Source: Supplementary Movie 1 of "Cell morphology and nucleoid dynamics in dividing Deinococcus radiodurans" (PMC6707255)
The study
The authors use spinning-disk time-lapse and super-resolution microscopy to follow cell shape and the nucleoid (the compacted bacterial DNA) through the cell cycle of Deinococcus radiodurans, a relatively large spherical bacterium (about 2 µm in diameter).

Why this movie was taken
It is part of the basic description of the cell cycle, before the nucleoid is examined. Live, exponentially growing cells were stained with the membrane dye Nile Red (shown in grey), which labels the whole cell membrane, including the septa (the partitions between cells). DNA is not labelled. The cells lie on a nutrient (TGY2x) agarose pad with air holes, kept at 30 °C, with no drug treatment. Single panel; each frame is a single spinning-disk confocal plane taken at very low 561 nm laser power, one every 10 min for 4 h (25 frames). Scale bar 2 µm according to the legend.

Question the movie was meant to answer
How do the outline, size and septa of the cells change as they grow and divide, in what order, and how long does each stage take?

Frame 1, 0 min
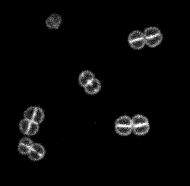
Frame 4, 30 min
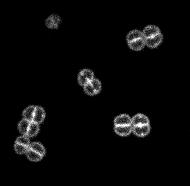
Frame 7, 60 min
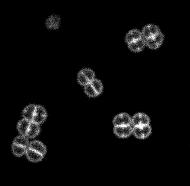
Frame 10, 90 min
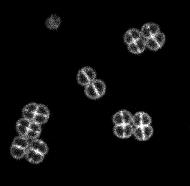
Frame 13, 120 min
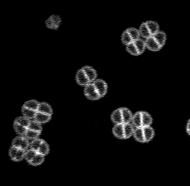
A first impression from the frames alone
The sister that looks larger in the plane tends to divide first. Seen: the late sister often looks smaller well before its delay shows. The clearest case is the lowest lower-left pair, where the small left cell (40-80 min) starts its foci later than its larger sister and closes 30-40 min later. In the central pair the upper cell looks smaller at 80 min and lags in both rounds. The other three pairs show the same direction with smaller size differences. Inference: slightly unequal division may set the sister delay through a size threshold, rather than by an inherited clock. A single optical plane can misstate size, and being more advanced can itself make a cell look larger.

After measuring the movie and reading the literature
Bigger partner often divides first; cause not shown
In one movie of a round bacterium, the earlier-dividing unit was the larger one at the start in 4 of 5 partner pairs and equal in the fifth, but several clearly unequal partners started together and size was not shown to set the order.

The test that matters, birth volume against septum timing over many lineages, cannot be run on this single-plane movie, and no other movie of the paper that I opened shows cell outlines. The cause is therefore untested.

Deinococcus radiodurans grows as two-celled diads; each cell builds a new septum at right angles to the old one. The first reader saw that the later partner often looks smaller and proposed a size threshold.

The pattern is partly there. I outlined ten units in all frames and followed the brightness of each new septum. In 5 of 5 unit pairs one leads, by 17-32 min. The leader is larger at 0 min in 4 of 5, by 6-22%, and equal in the central pair. Among six pairs of halves and six pairs of second-round diads, only four have resolvable lags: the larger leads in three and one is a size tie. Overall, 9 of 17 comparisons have a resolvable lag; the larger leads in 7, 2 are ties, none is reversed. They share ancestry and are not independent. Against a size rule, three comparisons with differences above 10% (halves in UR_R and LR_R, diads in UR_R) show no robust lag, and some second-round areas depend on the segmentation.

Much of the link is expected, because an older unit is larger. Growth of 0.42% per minute turns the measured lags into area ratios of 1.07-1.15. This covers the lower-right pair and nearly the lower-left one, but not the other three. Age offset alone is incomplete, and some additional size difference exists.

A fixed threshold is not supported. Early units are 9-19% larger in area than late ones at onset in 3 of 5 pairs and similar in 2; spread among units does not tighten at onset. Tilt could distort these areas.

The lowest pair is the best case for birth size: its cells close their old septa within about one frame, yet the smaller starts next 32 min later. The central pair, the only other with visible birth, starts tied in size. The paper shows that new septa are sometimes off-centre (Supplementary Fig. 7a), so unequal daughters are plausible; an adder could delay the smaller.

The paper already reports diad asynchrony and volume rising with phase but, in what I read, does not pair them. In E. coli, earlier division of larger newborns is an established expectation of the adder. What remains is a modest tendency in one movie of a coccus.

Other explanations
1. Unequal birth size delays the smaller partner, adder-like (25%). For: LW (old septa closed nearly together, smaller cell 32 min later); excess size gap in UR, C, LW; Supplementary Fig. 7a shows new septa placed at roughly 39-66% along the old septum, so unequal daughters do occur. An adder allows smaller size at onset. Against: unequal halves UR_R and LR_R and diads UR_R start nearly together; LL_mid halves are equal but lag; C is tied at 0 min.

2. Strict size threshold (5%). For: ratio at onset near 1 in LR and LL (2 of 5). Against: 9-19% differences in 3 of 5 and flat spread around onset.

3. Plane, tilt or crowding as main cause (20%). For: single plane; LW_L and LL_mid crowded; diad areas depend on the segmentation. Against: 5-pair ratios are stable across thresholds and wall brightness is not systematically lower in late units; these do not exclude tilt.

4. File or display artefact: not supported; every frame differs, few saturated pixels.

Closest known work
Nearest opened: PMC5895768 (passages). E. coli; under adder growth larger newborns divide earlier than small ones. Same relation; differs in organism, and it measures DNA and length in deeply constricted cells and models the siblings rather than following partners. What would be new here is only the tendency in D. radiodurans, in one movie.

PMC6707255 (source, opened): reports asynchrony and volume rising with phase, not their pairing within diads in what I read.

PMC12203958 (opened, passages): review of coccus division; mentions D. radiodurans septal asynchrony, no size-order result found.

Not opened, search openings only: PMC5506092 (mycobacteria, adder and asymmetric division), PMC7427965 (S. aureus division planes).

Seven title-and-abstract searches found no D. radiodurans study of partner size versus order; this is a limited search.

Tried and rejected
Intensity watershed of 20 halves failed because septa act as barriers. The nearest-ellipse partition worked for ten units but misplaced some diad borders, so diad areas use ellipse fits; both are reported. First ellipse run gave no output. First septum-index run used the wrong round for C and LW and was redone. In my first version I claimed that the larger half leads in UR_R, that three second-round diads clearly agree, that leads carry over in several lineages, and that the C lag precedes any size gap; the onset table does not support these and they are withdrawn or narrowed. Ellipse areas of C and LW after frame 9 not used. DNA movies cannot give cell size.

